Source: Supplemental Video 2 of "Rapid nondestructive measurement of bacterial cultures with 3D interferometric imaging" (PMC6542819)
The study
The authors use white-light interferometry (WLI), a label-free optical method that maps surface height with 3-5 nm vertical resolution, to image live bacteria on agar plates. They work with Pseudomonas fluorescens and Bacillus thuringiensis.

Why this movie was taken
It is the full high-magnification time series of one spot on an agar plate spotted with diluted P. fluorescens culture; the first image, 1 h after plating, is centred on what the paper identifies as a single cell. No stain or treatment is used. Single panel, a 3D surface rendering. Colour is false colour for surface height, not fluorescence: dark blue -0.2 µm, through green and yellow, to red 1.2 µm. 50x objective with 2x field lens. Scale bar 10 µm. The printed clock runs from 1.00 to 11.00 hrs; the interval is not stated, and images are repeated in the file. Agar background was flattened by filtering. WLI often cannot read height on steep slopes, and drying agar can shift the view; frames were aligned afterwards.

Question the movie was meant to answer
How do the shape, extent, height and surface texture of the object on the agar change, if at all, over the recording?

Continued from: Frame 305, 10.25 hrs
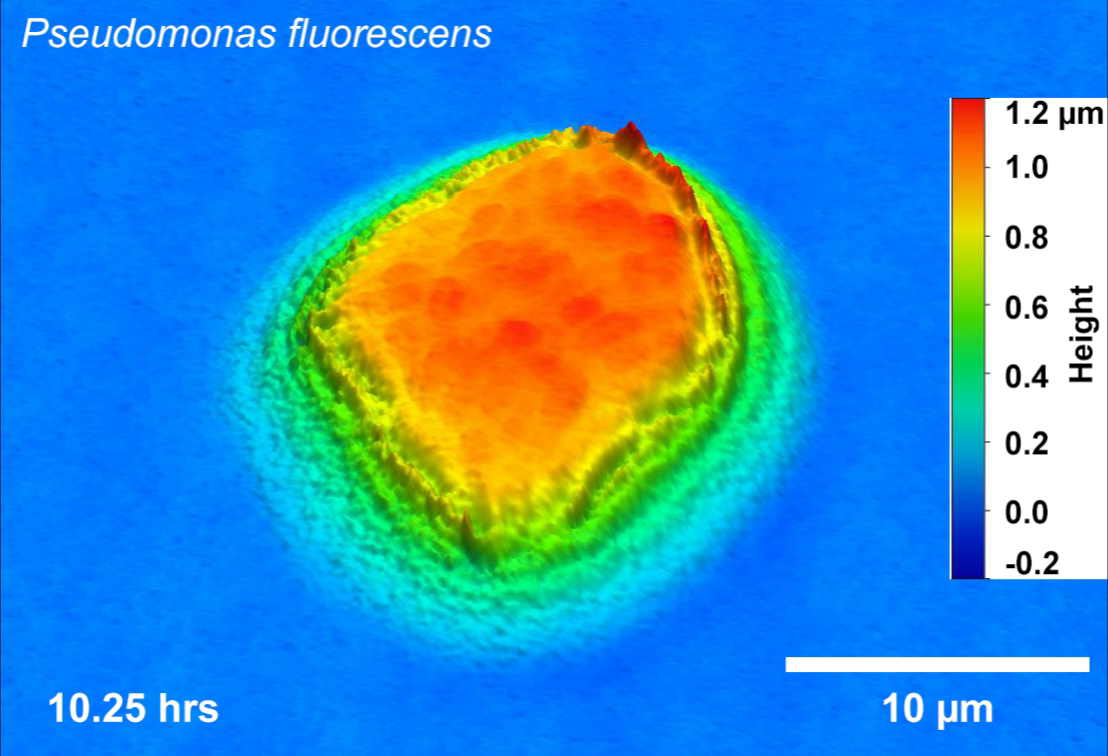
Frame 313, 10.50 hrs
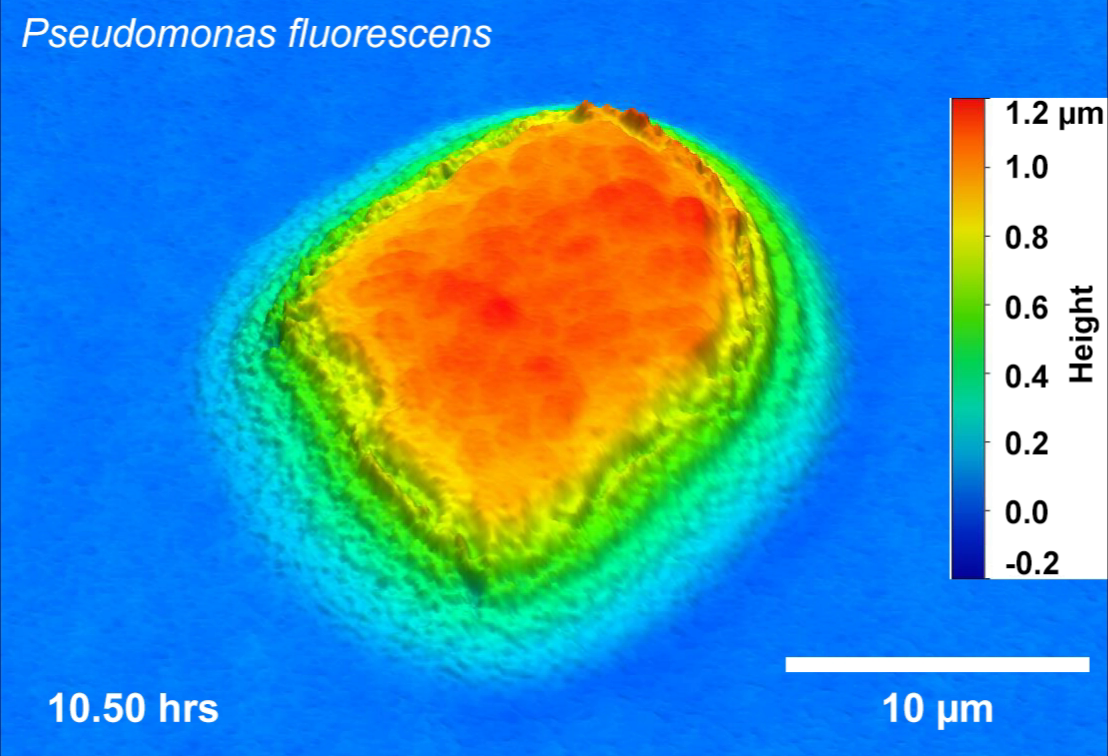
The microcolony is still widening while its middle swells slightly, so dividing cells are probably pushing outward with some crowding at the centre. The plateau broadens from about 14 to roughly 16 µm and the collar from almost 20 to about 21.5 µm. Since 8.0 h the plateau has grown on both axes and its area is up nearly fivefold, implying a doubling time of roughly 1.1 h, plausible for this species on rich agar and much the same as between 7.0 and 8.0 h. At that pace division alone would add about 15-17% in 15 minutes; the roughly 20% seen here is only slightly more, so wetting and better readings at the rim need explain only a small part of this step.

Raised patches near one flank keep their arrangement while moving outward with that edge, supporting a cohesive sheet pushed from within. In the centre, one patch rises to about 1.15 µm and joins a neighbouring rise, while another nearby flattens. The bare agar has not risen, so this is more than a baseline shift. Rods tilting up or squeezed together there would fit, but a rise of about 0.1 µm still does not establish a second layer.

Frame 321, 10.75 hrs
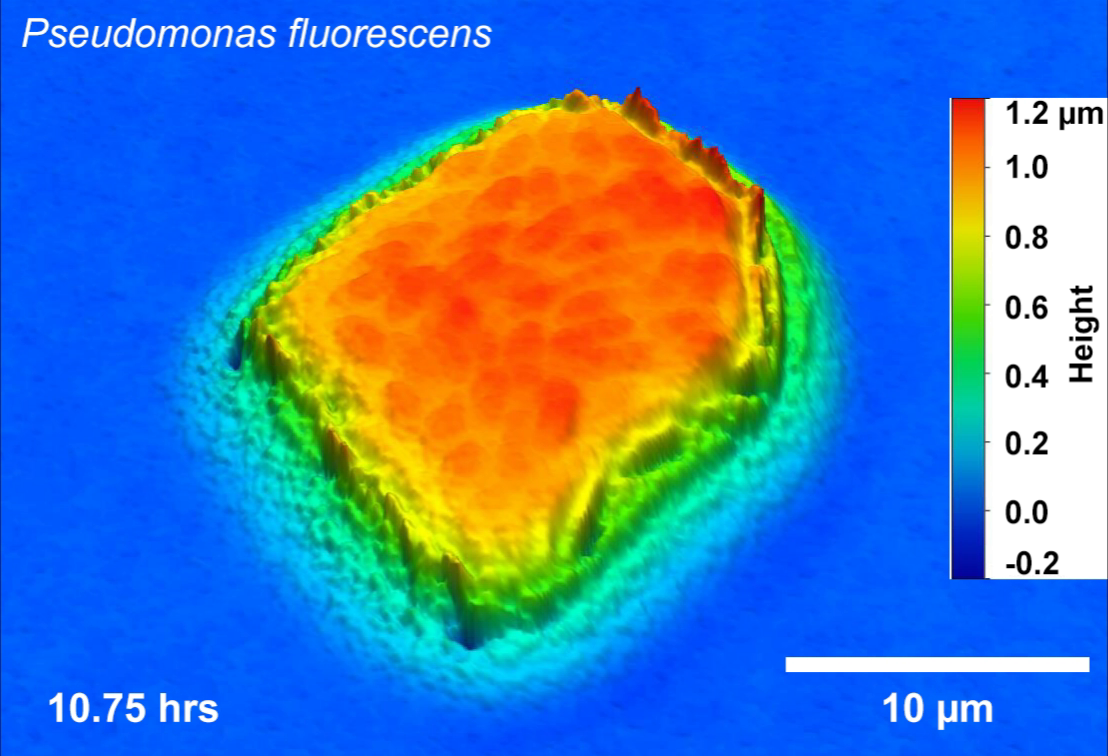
The microcolony is still spreading, with growth continuing across the cohesive sheet. Its plateau widens from roughly 16 to 17 µm or a little more, while the collar gains about 1 µm, to just over 22 µm, so the cell-rich part again advances faster than its wet fringe. On top, the smooth central rise resolves into many separate oval patches, about 1-2 µm long, divided by shallow seams. Single rods or small groups under a thin film would fit, though no cell outline is certain. The film may have thinned over the cells, but the steep drops at the rim sharpen and the bare-agar reading shifts in the same image, and the plateau's overall relief is no greater than at 10.25 h, so a change in the measurement is an equally good explanation.

The central peak drops to about 1.1 µm, but the bare agar also reads roughly 0.05 µm lower, so the colony has not clearly thinned. Near one lobe, a patch stands out more sharply, perhaps a tilted cell, but still not a second layer.

The notch reappears in the same place, with steep drops around the rim. Its filling at 10.25 h was therefore probably mostly film or recovered signal rather than new cells, and uneven lobe growth becomes plausible again.

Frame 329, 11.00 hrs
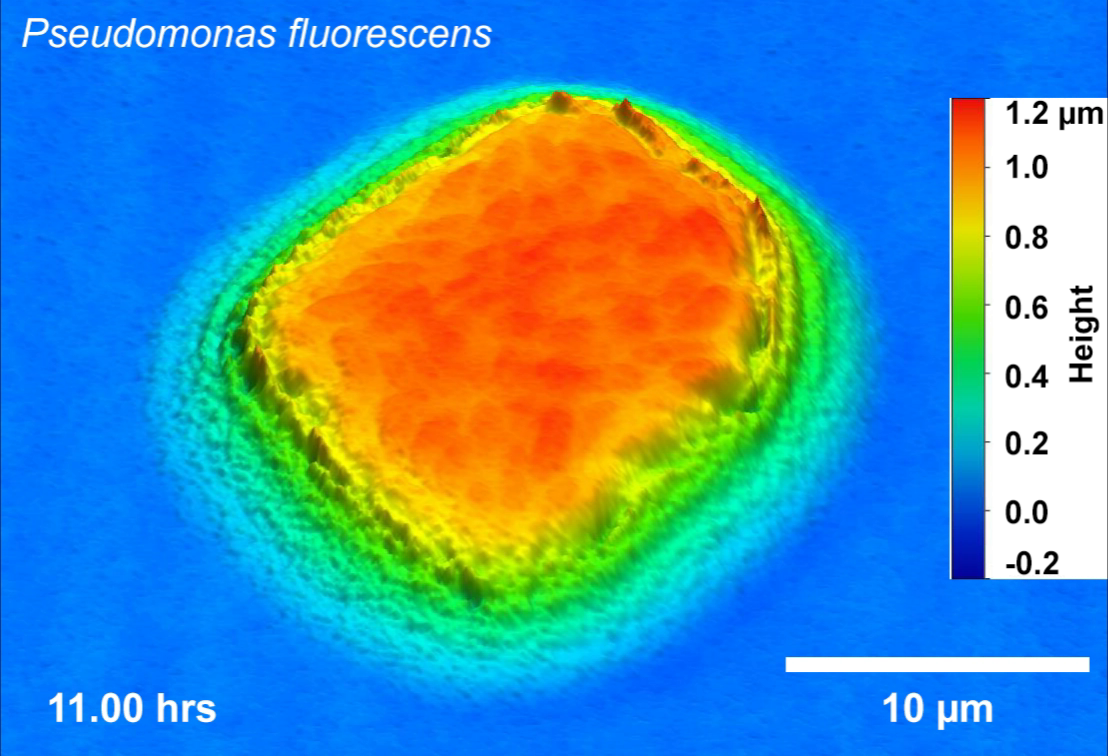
The wet fringe of the microcolony advances while the cell sheet itself gains little ground, so the water film has probably swollen outward. The collar widens from just over 22 to about 24 µm, its shoulders rise and broaden at about 0.3-0.6 µm, and its outline becomes rounder, as surface tension would favour. The plateau stays near 17 µm, with at most a few percent more area. Division need not have paused, since daughters at the rim could lie hidden beneath the film.

On top, the seams between the oval patches soften and the notch partly fills, the reverse of the last step. A thicker film would do both, but so would blurrier imaging and better readings on the flanks, and the bare agar also reads about 0.05 µm higher, which lifts the shoulder readings too. Near one lobe, the tall patch and its neighbours keep their arrangement, so the sheet remains cohesive.

The plateau still reads about 1.0-1.1 µm despite that higher baseline, so the sheet has not thickened. Over ten hours, the founder's descendants have built a broad sheet, probably about one cell thick, with no second layer established.

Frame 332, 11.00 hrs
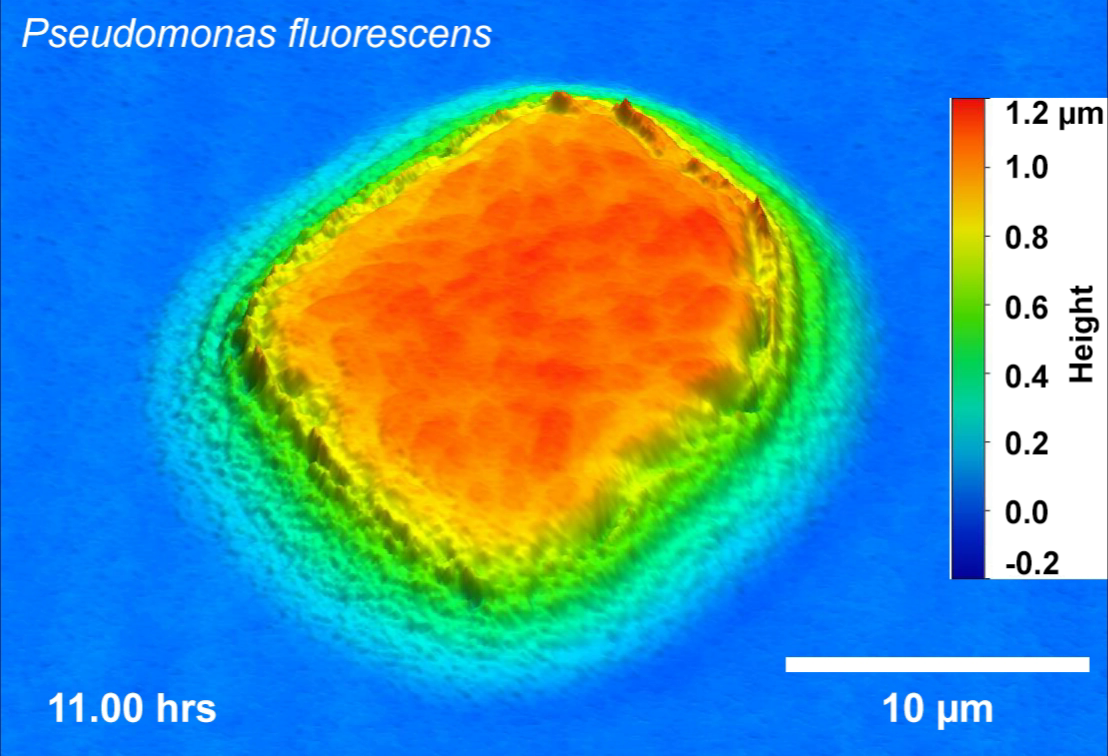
The microcolony shows no change here because no biological time has passed: the clock still reads 11.00 hrs, and the plateau, its oval patches, the notch and the film-like collar all match the previous image, so this is the same measurement repeated. The stillness therefore says nothing about whether the cells have stopped dividing or entered stationary phase, and the film swelling I suggested at the last step remains untested.

The recording ends with a cohesive sheet of the founder's probable descendants, its plateau about 17 µm across and only about 1.0-1.1 µm high, inside a collar about 24 µm wide. Mostly sideways growth remains the best reading, but surface height alone cannot count the cells or separate them from water and secreted polymer.

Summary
A *Pseudomonas fluorescens* cell on agar draws nutrients from the gel and oxygen from the air, elongates, divides, and pushes its daughters outward beneath a capillary-held water film. At 1.00 hrs the founder appears as a core nearly 3 µm wide and a little over 0.4 µm high, inside a collar about 5 µm across that is probably a meniscus. It changed slowly until 2.5 hrs, the collar gaining about a fifth in area, consistent with a cell leaving lag. By 4 hrs the core approached 5 µm long, suggesting division, and by 5.5 hrs the descendants probably formed a compact mound 0.8-0.9 µm high. Growth then turned sideways: the plateau reached about 11 µm at 9.5 hrs and 17 µm at 11 hrs, its area doubling roughly every 1.1 h between 7 and 10.5 hrs, while its height rose only to 1.0-1.1 µm, partly through a baseline shift. Rods of the related strain SBW25 are about 1.0 µm wide (PMC11957537), so division within a roughly single-cell-thick sheet probably drove this. The collar reached about 24 µm, and the sheet stayed cohesive. No division or cell boundary was resolved.

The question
The movie answers this partly. Extent is clear: between 1.00 and 11.00 hrs the collar widens almost fivefold and the raised core or plateau nearly sixfold. Shape changes from a small ridged core (1.00 hrs) to a stubby mound (5.50), then a broad, flat-topped, angular sheet (9.50-11.00). Height rises about two and a half times, from just over 0.4 to about 1.1 µm, mostly by 7 hrs, then nearly levels off. Texture changes from ridges to a plateau dotted with micrometre-scale patches, clear at 9.50 hrs and denser by 11.00. Poorly read steep flanks and baseline shifts make rim relief and small height changes uncertain. Cell number, layering and film composition remain unanswered.

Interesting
First, the collar's margin beyond the tall part of the colony stays at roughly 2-3 µm from about 4.5 hrs to the end, while the area of that tall part grows tens of times. A fringe whose width does not depend on colony size would fit a meniscus set by the height of the sheet's edge, which changes little, although osmotic water drawn by secreted polymer, or surfactant, may contribute. The near-constant width is fairly secure, the cause is not; polymer- or surfactant-deficient mutants and controlled humidity would test it.

Second, the plateau stays near 1 µm high while its area grows about tenfold after 7 hrs, suggesting that stacking is delayed. In the paper's *Bacillus thuringiensis* recording, upward growth shows as a distinct central step, which appears around 10.25-11 hrs and roughly doubles the local height; nothing like it appears here. In the paper's low-magnification *P. fluorescens* recording, crowded, merging colonies reach several µm by 11 hrs, so crowding may bring stacking forward. I am moderately confident, since cells may sink into the agar. In *E. coli* microcolonies, adhesion sets the size at which a second layer forms (PMC5856753), so confocal imaging of fluorescent cells with altered adhesion, on agar of different stiffness, would show when layering begins.

Third, raised patches keep their arrangement while the sheet expands, and a notch between lobes recurs at the same site. Tilted rods or differently aligned groups are possible, but my confidence is low. Registered membrane fluorescence and cell tracking would test this.

